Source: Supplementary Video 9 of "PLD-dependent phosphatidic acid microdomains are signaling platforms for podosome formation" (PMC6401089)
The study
The authors use drugs, a fluorescent lipid sensor and live microscopy to ask what phospholipase D (PLD) and its product phosphatidic acid (PA) do in podosomes, small adhesive structures with an actin-rich core, in human monocyte-derived dendritic cells.

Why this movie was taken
To follow PA sensor and actin together in the same cell through successive treatments. Living cells express GFP-PASS (PA sensor) and LifeAct-iRFP (labels F-actin, including podosome cores), filmed by TIRF, which shows the membrane next to the glass. Left, GFP-PASS; middle, LifeAct-iRFP; right, merge (PASS green, LifeAct magenta). The inset in each panel enlarges the boxed area. Labels at lower left give the treatment: NT, untreated; then 25 mM n-butanol for 10 min (diverts PLD from making PA); then 1 µM fMLP, a chemoattractant. The printed clock runs from 0 to 36 min. The stated acquisition interval is 1 s in the video legend but 2 s in the figure legend; the file has 279 frames, so roughly 8 s per frame on average. No scale bar is visible.

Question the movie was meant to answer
How do the PA sensor and actin signals behave, in space and time, across the treatments, and how do they relate to each other?

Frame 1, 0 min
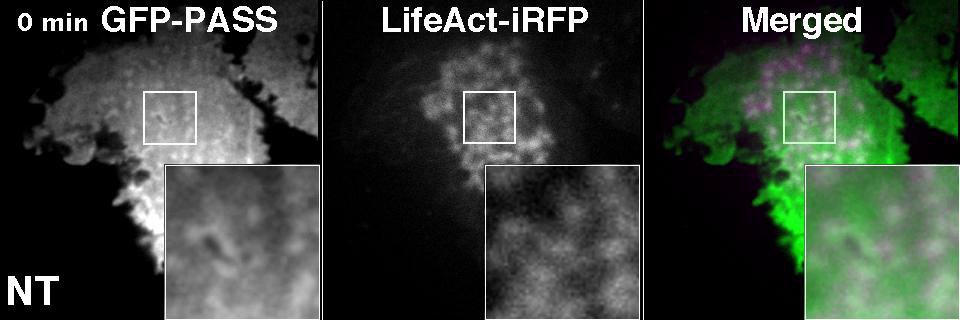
This dendritic cell grips the glass with podosomes. In each one, Arp2/3-branched actin forms a core that pushes against the substrate, surrounded by a ring of integrins and adaptors and linked to its neighbours by actomyosin cables. Cores normally turn over within minutes, so a cluster persists only while actin polymerization is kept up. PLD cleaves phosphatidylcholine into PA, a membrane lipid that, in other work, recruits or activates actin regulators and the PIP2-producing kinase PIP5K. n-Butanol will make PLD form phosphatidylbutanol instead of PA; fMLP will then stimulate the formyl-peptide receptor, which in phagocytes activates PLD and actin remodelling.

Untreated, the cell is well spread and has assembled one dense podosome cluster: LifeAct marks many closely packed cores under the central part of the cell, with F-actin weak elsewhere. PASS covers the whole visible adherent surface and is strongest in a ragged-edged lobe beyond the cluster, so high PASS signal does not by itself predict podosomes. On top of this broad pool, PASS rises by about a tenth over its immediate surroundings at roughly nine cores in ten, and not beside them. PA is therefore probably slightly enriched at podosomes. Closer membrane contact could add to the rise, but in the same study's movie of GFP-Akt-PH, another membrane-lipid probe, cores show no such enrichment. Spo20-based sensors such as PASS also bind PIP2 and PI4P in vitro (PMC12419160).

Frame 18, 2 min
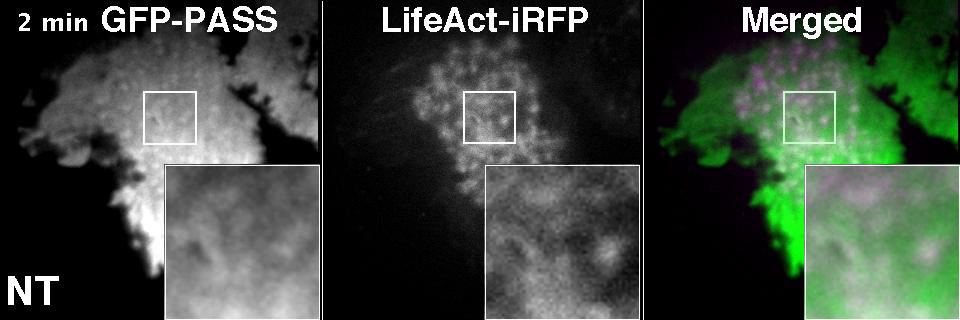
Untreated, the cell keeps its podosome cluster while remodelling the cores inside it. In the enlarged region, an existing core stands out over about two minutes and ends well separated, while several neighbours fade or blend into a diffuse network and another actin patch strengthens. The whole cell drifts by about an eighth of the box width meanwhile, so cores slide through the enlarged region; relative to the cell's own edges the cluster stays put. Actin assembly and disassembly are probably near balance across it. This turnover is the baseline against which any butanol effect has to be judged.

PASS remains broad and strongest in the outer lobe, and it keeps its small local rise at most cores, including the newly prominent one. That fits PA accompanying cores through their turnover. The dark slit in PASS nearby travels with the cell and looks softer as the cell's edges also blur, so focus explains its softening better than membrane settling onto the glass.

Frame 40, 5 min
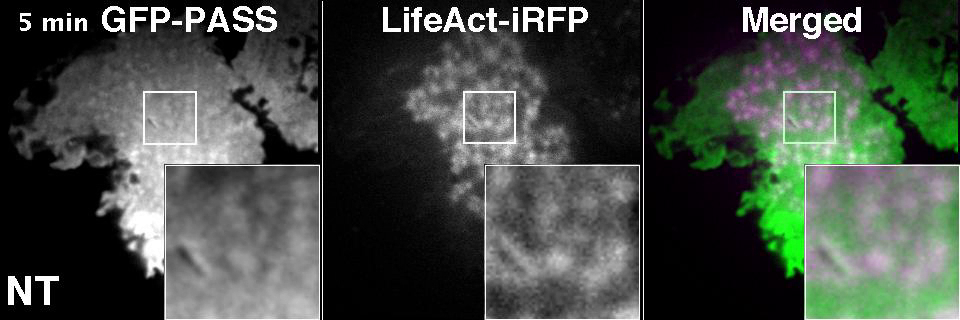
Still untreated, the cell renews individual podosomes while holding the cluster in place relative to its own edges, as the whole cell drifts slightly further. The prominent core of the last note broadens within about half a minute and becomes part of a curved actin band, an upper patch condenses then spreads, and new cores strengthen below and at the far side of the enlarged region. Actin is probably being redistributed among neighbouring cores as some grow, fuse or divide, rather than being lost overall.

PASS follows this turnover at low contrast: most cores present at 5 min, the new ones included, carry a local rise of under a tenth above their surroundings. The rise is weakest around 2-3 min, when the image is softest, and recovers as focus improves, so its changes here should not be read as changes in PA.

The PASS-dark slit persists and is sharper again, now flanked by a thin actin line; an actin-lined membrane fold is plausible. PASS becomes more granular and the margin lacier, but sharper focus around 3 min may explain much of this.

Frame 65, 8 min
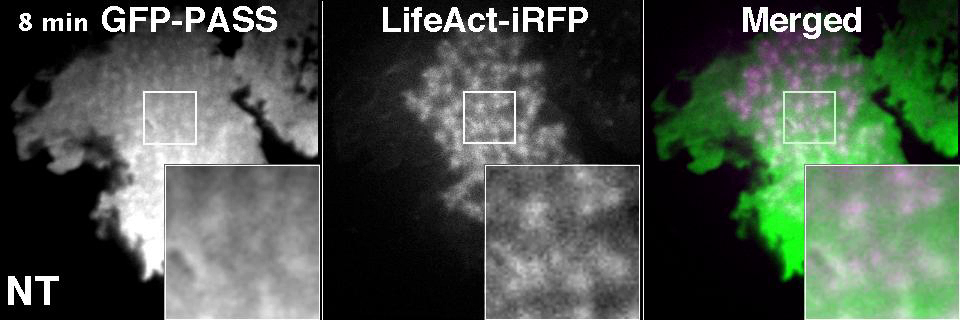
The untreated cell keeps turning over its podosome cores, and this interval shows one form and reshape. In the enlarged region, LifeAct rises at a dim site, stretches into an elongated actin body within about two minutes, then tightens into a compact round core by 8 min. Meanwhile, the neighbouring actin patch swells into one broad mass and then resolves into several smaller cores. Branched actin is probably assembling and being pruned locally, with cores fusing and splitting, although TIRF cannot separate true fusion from closely packed cores. At the cluster's outer end, cores align into a curved chain, while the cluster as a whole holds its place in the cell.

PASS rises with this core: a ridge lies along the elongated body at 6-7 min, and a local spot remains once it compacts. Most other cores carry a similar small rise, about 8-10% above the adjacent membrane, so PA enrichment at cores appears sustained, though low in contrast. The PASS slit and its actin line look fainter by 8 min, but PASS is also blurrier now and the slit is moving to the box edge, so the fold need not be flattening.

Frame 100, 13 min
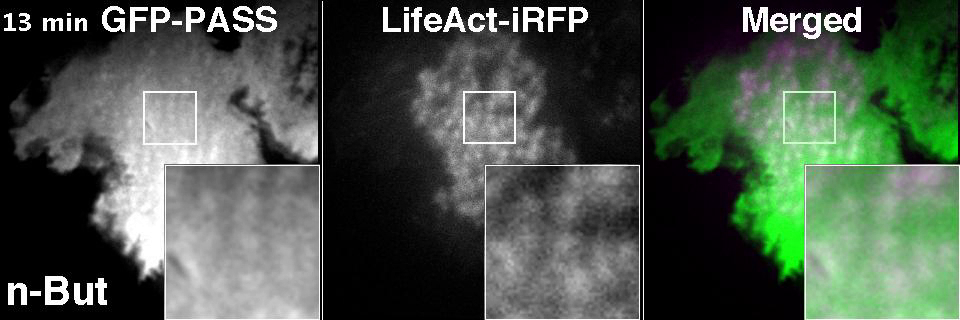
The podosome cluster keeps turning over until butanol arrives, and it still stands when the butanol recording begins. Before that, the compact core seen at 8 min survives, smaller, for about four minutes, while the broad neighbouring actin mass spreads and clears in its middle, leaving a curved actin band around a gap by 12 min. Actin is probably lost there and kept or rebuilt alongside.

From 10 to 12 min, sharper focus makes the PASS spots at cores easier to see, and every core detected in the enlarged region carries one. This fits the small PA enrichment already present at most cores rather than a new rise.

At 13 min the cores look smeared and the compact core seems to vanish, but this image blends views from just before and just after butanol, and the whole field shifts slightly between them, so neither change is core loss. The cluster keeps its footprint and PASS stays strong. LifeAct over the cluster is about a fifth dimmer after the change, but it dims by nearly as much in the adjacent cell, so a loss of podosome actin cannot yet be claimed.

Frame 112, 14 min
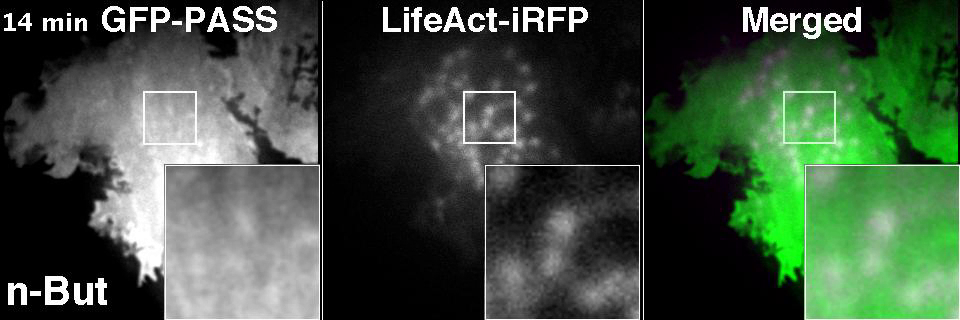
Under butanol, the cell is now dismantling part of its podosome cluster. LifeAct thins between the cores first, leaving them as separate dots, and then cores disappear, especially from the end nearest the PASS-rich lobe, so the cluster both shrinks and becomes sparser: well-defined cores fall by roughly a quarter in about a minute. The view is now steady and the losses are staggered from core to core, so this is not the image blending seen at 13 min. In the enlarged region, a curved actin band loses its outer arm while its remainder condenses into two linked cores. Lower PA supply is probably tipping the balance from assembly toward disassembly, with the loose actin between cores going first, although butanol could also act independently of PLD.

PASS stays strong overall, but its local rise at the surviving cores slips from about 7% to 5%. That is the direction expected if PLD-derived PA falls at podosomes, though slightly softer focus than before treatment could contribute; unbound sensor or PA from other enzymes may hold up the rest. The cell is not simply detaching: its side lobe keeps its full area.

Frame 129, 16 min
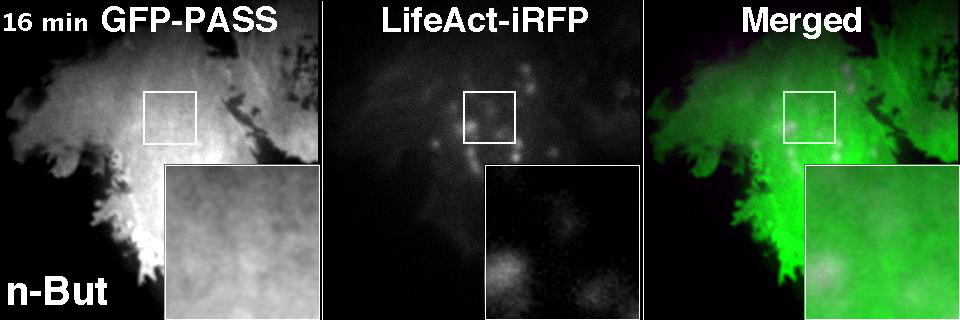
Under butanol, the podosome cluster collapses to about a dozen scattered cores in roughly two minutes. Cores fade where they stand, each on its own schedule. In the enlarged region, the lower of the two linked cores goes first, the upper one lasts about a minute longer and then dims almost to nothing, while a neighbour stays bright. That asynchrony argues against defocus or bleaching and points to local actin disassembly. No clear new cores replace the lost ones, so renewal has probably failed while existing cores run down, as expected if PA supports core assembly. In the same study's movies, another cell also loses most of its podosomes in n-butanol, whereas one in t-butanol, which PLD uses poorly, keeps its cluster; a general alcohol effect is therefore unlikely, though other n-butanol effects remain possible.

Survivors include an actin streak near the PASS-rich lobe, so the loss does not sweep steadily from that end.

The cell stays spread, only starting to draw in its side lobe, and bulk PASS does not fall. PASS spots at the remaining cores persist at about 5% above their surroundings. Adhesive membrane therefore outlasts podosomes, and bulk PASS does not predict their loss.

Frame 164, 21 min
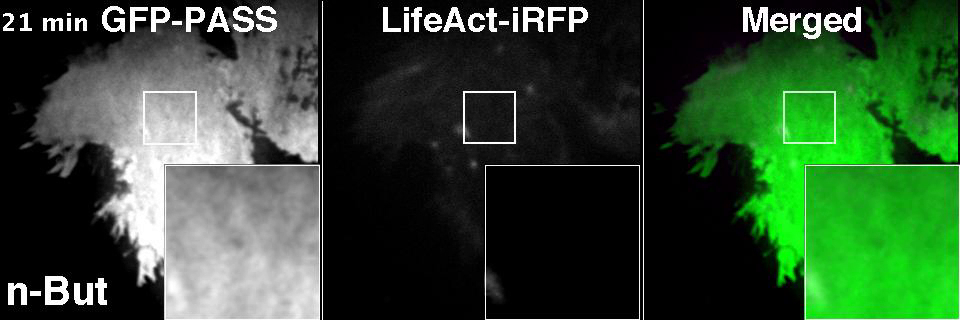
Under butanol, the cell loses most of its remaining podosomes, though more slowly than in the first two minutes: about a dozen cores dwindle to a few faint ones over five minutes. The actin streak disassembles along its length until only one end remains as a dot by 19 min. A bright core nearby fades at 20-21 min, while the core at the enlarged region's edge dims and shrinks to one side. Survivors hold their positions and no replacement cluster forms, which supports failed renewal plus slow run-down of existing cores. Bleaching may add to the dimming but would not produce these staggered losses.

The cell is no longer fully spread: its broad side lobe gradually pulls back, leaving spiky strands that look like retraction fibres. Weakened adhesion or unopposed contractility could explain this, directly or through butanol's other effects.

PASS stays strong, and by 20-21 min is slightly raised beside the shrinking core, so bulk PASS still does not track podosome loss.

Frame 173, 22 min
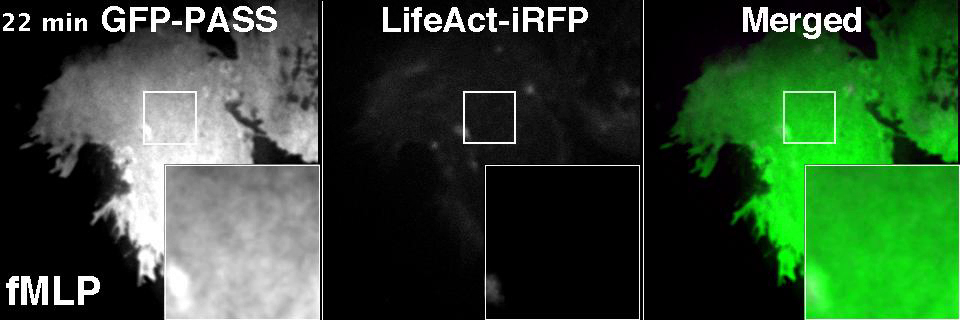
Under butanol, the cell now concentrates PASS at one of its last podosome cores, even though that core is not growing. In the enlarged region, the slight PASS rise of the last note strengthens over less than a minute into a distinct patch at the residual core, while LifeAct there stays weak and nearly constant. The rise begins before the fMLP label appears, and the images just after the label still continue the butanol recording without a break, so fMLP cannot have caused it. PA may be accumulating locally through PLD activity that escapes butanol or through another enzyme such as diacylglycerol kinase. Closer membrane contact alone would be expected to raise LifeAct too, but a small fold or vesicle carrying sensor could still explain the patch.

Local PASS enrichment is therefore not followed at once by core growth. About half a dozen other cores remain, mostly faint, and the side lobe stays retracted. No response to fMLP can yet be assigned.

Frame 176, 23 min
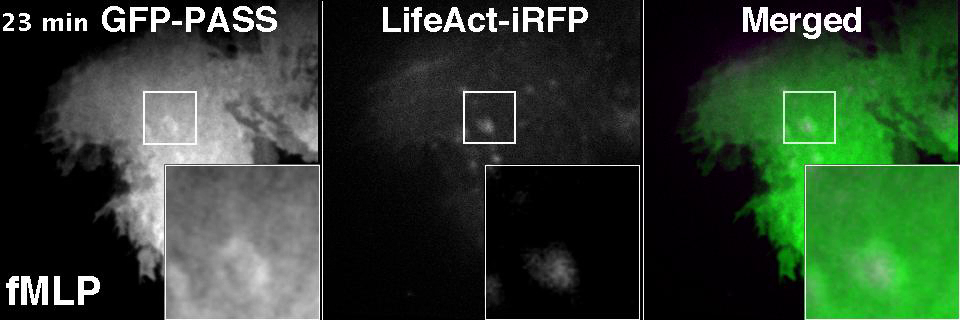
The dendritic cell starts adding actin to podosome cores that outlasted butanol as the recording changes to fMLP. The enlarged region seems to show a core emerging at an empty site while the old one fades, but the whole cell has jumped within the view by nearly half the box width. The two positions are the same residual core, because the other surviving cores and the cell edges make the same jump. This image blends the views before and after fMLP, so the apparent smear gathering into a core is the after-image fading in, and the speed of growth is not resolved. Formyl-peptide signalling may be reactivating Arp2/3-driven assembly, but butanol washout, if it accompanied the change, could do this alone: in the same study's washout movie, cores regrow around survivors without fMLP.

PASS stays with this core: the patch that built up late in butanol has not faded but moved with it. The order of PASS and actin growth is therefore known only in part, with PASS enriched before the regrowth. The overall fall in PASS also appears in the adjacent cell, so it is either an imaging change or a response of both cells. The faint sheets beside the adjacent lobe and along the margin are overlapping images, not protrusion.

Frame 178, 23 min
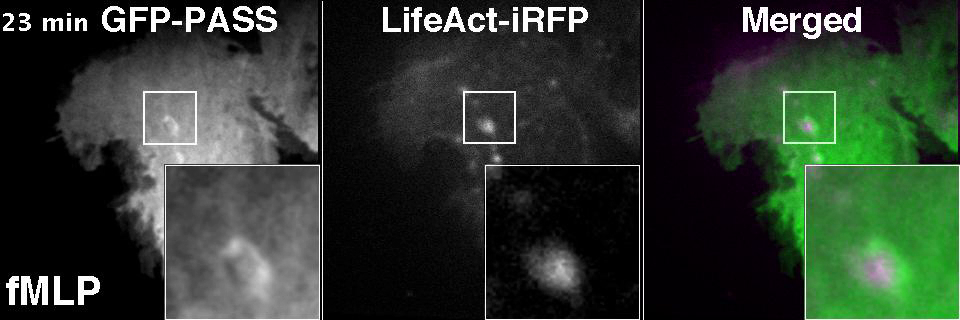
The cell keeps the residual core as its most prominent podosome in the enlarged region while the view settles on the fMLP recording. LifeAct appears to brighten and tighten, and PASS to sharpen into an incomplete ring, over about 15 seconds, but the image is still a blend in which the after-fMLP view is replacing the earlier one, so neither change can be timed. What the later view shows is PASS hugging the core, strongest along one flank, with a dark gap on the other. PA may be enriched in membrane bordering the core, perhaps where actin assembly is promoted. The dark gap, however, sits where the PASS-dark slit lay before treatment, so an existing membrane fold probably helps shape the ring.

A second surviving core just outside the enlarged region also carries a PASS spot, so the association is not unique to one site. The side lobe is not withdrawing: once the jump of the whole cell is allowed for, its margin stays where it was in late butanol.

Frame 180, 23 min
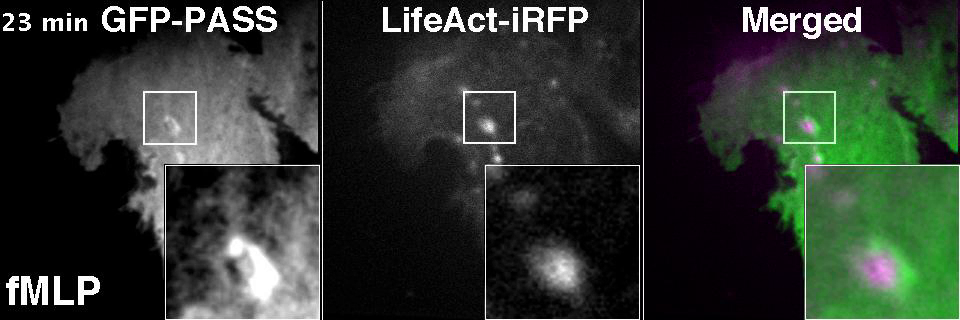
The dendritic cell has regrown some of the cores that survived butanol, and this is the first unblended view of it under fMLP. The residual core in the enlarged region is more than twice as bright in LifeAct as in late butanol, and a survivor just below it more than three times, whereas three other survivors are at most 1.4 times brighter. Actin has therefore been added selectively, beyond any change of imaging gain. A faint second core is also visible in the enlarged region, at a site that held a core until a few minutes into butanol, so some regrowth may reuse old adhesion sites.

PASS remains as a crescent along one flank of the residual core, ending in a bright spot. The sudden intensification in the enlarged PASS panel is a display-contrast change, because the same core looks almost unchanged in the full view and merge; it is not a burst of PA. The darkest PASS, at the core's opposite flank, is the slit already present before treatment, so it is not simply sensor excluded by actin. Asymmetric PA supply or membrane folded around the core could both give the crescent. The side lobe is still retracted.

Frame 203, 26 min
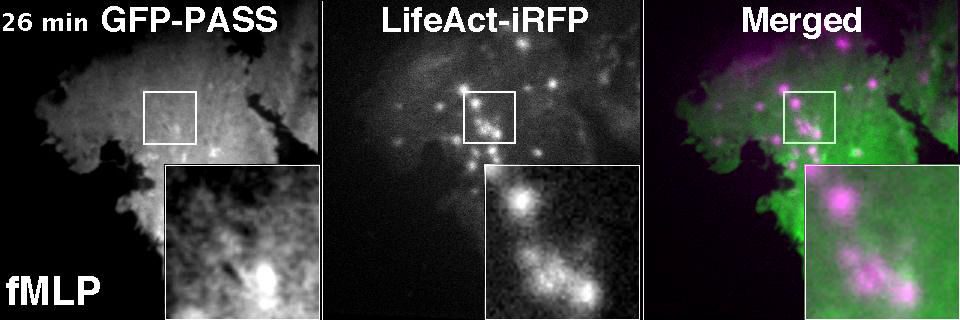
The dendritic cell now rebuilds podosomes across much of its adherent surface. Over about two minutes, new LifeAct cores appear one by one, scattered well beyond the enlarged region, so fMLP, perhaps helped by butanol washout, is probably restoring core initiation broadly. At least three of the growing cores, including the upper one in the enlarged region, sit where cores faded under butanol, so adhesive remnants such as integrins may mark the sites.

In the enlarged region, the rebuilt core elongates toward its PASS-rich flank. PASS condenses there into a compact patch first; actin then extends into it and forms a distinct core by 25 min, while PASS stays high and declines only slightly. This order fits local PA preceding actin assembly, as well as core splitting or a membrane fold guiding growth. The upper core grows from a faint spot to a bright, round podosome with a smaller PASS rise that accompanies its actin. Most bright cores outside the box likewise show PASS about 8% above their surroundings, so local enrichment is common and the strong patch is the exception.

The free margin pushes outward and its lower spikes give way to a broader lobe: the side lobe regains about half the area it lost under butanol.

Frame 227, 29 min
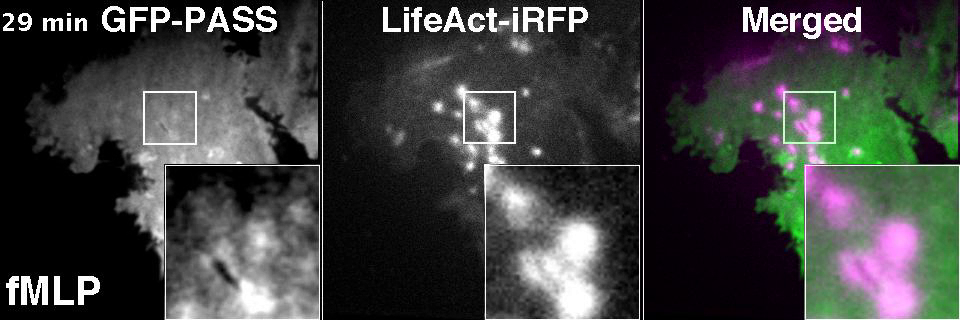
The cell is now growing and clustering its podosomes, adding actin around the rebuilt cores while some scattered ones fade. In the enlarged region, a faint LifeAct smear condenses within about a minute into a new core, which keeps enlarging until 29 min as the lower core grows beside it. The upper core holds until about 28 min, then dims and spreads, so turnover has resumed alongside assembly, probably sustained by Arp2/3 activity under fMLP.

PASS is already strong at the lower core at 26 min, then extends toward the new one and settles as a broad patch over it. Actin is faintly visible there before that patch is clear, so this core does not repeat the PASS-first order of the last note; PA may support growth as much as initiation. A new core just outside the box also carries a PASS spot.

The PASS-dark slit sharpens between actin bodies, so a membrane fold could still shape these signals. The free margin spreads slightly further.

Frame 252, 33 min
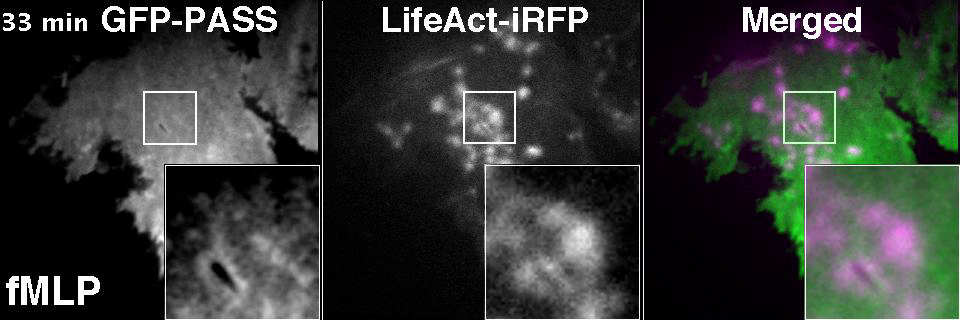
The cell is reshaping its central cores and assembling more podosomes toward its upper side, while keeping the outlying ones. In the enlarged region, the upper core divides into two spots by about 31 min; the first then fades while the other lasts to about 32 min and then weakens. The largest core stretches and sends out a small side core around 32 min, so several cores now lie in a loose ring. Branched actin is probably being redistributed among neighbouring sites. The abrupt dimming and haze at 33 min are not podosome loss: LifeAct drops by about half at once in the adjacent cell and the flat background too, outlying cores dim at least as much as the central region, and the image here blends the two exposures.

PASS at the largest core dips around 30-31 min and is raised again by 32 min while its actin stays bright, and PASS at the lower core weakens and partly recovers. Actin does not follow these dips, so they give no evidence that cores need a steady local PA signal. Most cores outside the box still carry PASS about a tenth above their surroundings. The free margin holds its gains, becoming jagged.

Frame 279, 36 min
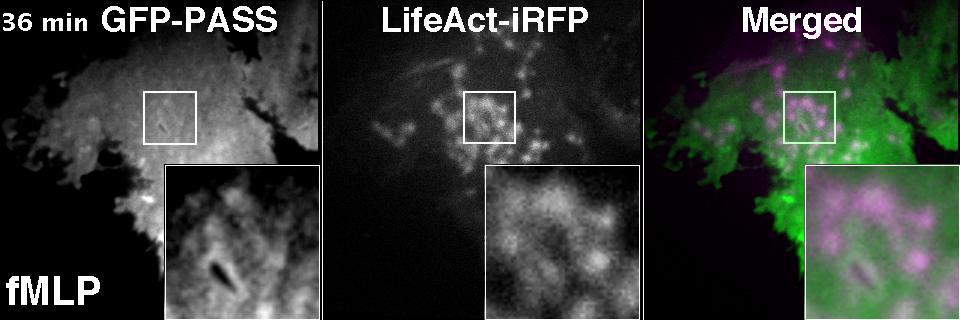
The dendritic cell is multiplying podosomes partly by splitting existing cores, ending with a central cluster of more numerous, smaller cores. In the enlarged region, the largest core elongates, then resolves into two by about 34 min. Its lower half tightens into a round core, while the upper half smears into a band before a small core emerges there by 36 min. With neighbouring actin, these form a ring around an actin-poor centre. Just outside the box, one bright core likewise breaks into several dots. Branched actin is probably being pruned inside large cores while polymerization persists at their edges, although TIRF cannot separate true division from close neighbours. Some upper outlying cores dim.

PASS stays raised at the lower daughter as it separates and rounds up, but only weakly at the upper one, so splitting does not need equal PA enrichment on both sides. By 36 min, a clear PASS spot overlaps the broad upper actin, and most cores outside the box show PASS about a tenth above their surroundings. A bright PASS spot at the lower margin has no matching actin core and may be a membrane fold. The side lobe has regained its pre-butanol area.

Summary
The dendritic cell maintains podosomes by balancing actin assembly against disassembly in each core. PA from PLD is thought to favour assembly. Untreated (0 to about 12 min), individual cores form, fuse, split and fade while the cluster holds its place in a slowly drifting cell. Under n-butanol the cluster still stands at 13 min, then falls to about a dozen cores by 16 min and about half a dozen, mostly faint, by 21-22 min. Cores fade where they stand, at different times, without a replacement cluster, so renewal has probably failed. The cell stays attached, though its side lobe loses about a third of its area. Under fMLP (23 min) actin first returns to cores that survived butanol; scattered cores follow by 26 min, some at sites vacated under butanol, and existing ones grow, cluster and split by 36 min as the lobe respreads fully. Receptor signalling may restart assembly, but in the same study's washout movie cores regrow without fMLP. The rebuilt cluster is patchier than the original.

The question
The movie answers this partly. Actin's response is clear: a dense cluster, near-complete loss by 22 min, regrowth from 23 min. PASS stays broad and does not fall globally as podosomes disappear. Its later overall drop comes at the change to fMLP and affects the adjacent cell as well, so imaging may explain it. Locally, PASS sits about a tenth above the adjacent membrane at most untreated cores, about 5% at cores surviving the first minutes of butanol, and about a tenth again after recovery. The same study's Akt-PH probe shows no such rise, which argues against membrane contact alone. The association is therefore weak but widespread, with strong patches at few cores. PASS precedes actin at one site (about 25 min) and rises together with it at another (27-28 min). The speed of the switches at 13, 23 and 33 min is hidden, because images from before and after are blended and the view shifts at the first two. With one cell and no inactive-sensor control, causality remains unresolved.

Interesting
First, PASS accumulates at a residual core late in butanol (21-22 min), and that same core is among the first to regrow under fMLP. Local PA might prime a core for regrowth, though a membrane fold could also explain the patch. I am confident that it is the same core, because other survivors and the cell edges shift with it, but not of the cause. A PA-blind PASS mutant, a membrane marker and diacylglycerol kinase inhibition would help.

Second, at least three cores return where cores had faded under butanol, so the adhesion ring or membrane may remember the site after actin is gone. Confidence is moderate, with few sites. Imaging integrin or vinculin through butanol and recovery would test it.

Third, PASS forms a crescent on one flank of the regrown core (23 min), and actin later extends that way. PA may bias where actin grows, but a PASS-dark slit present since before treatment borders the other flank, so membrane shape may contribute. Confidence is moderate for the asymmetry and low for causality. Dual-colour imaging of many cores with a membrane marker and local optogenetic PLD activation would test it.

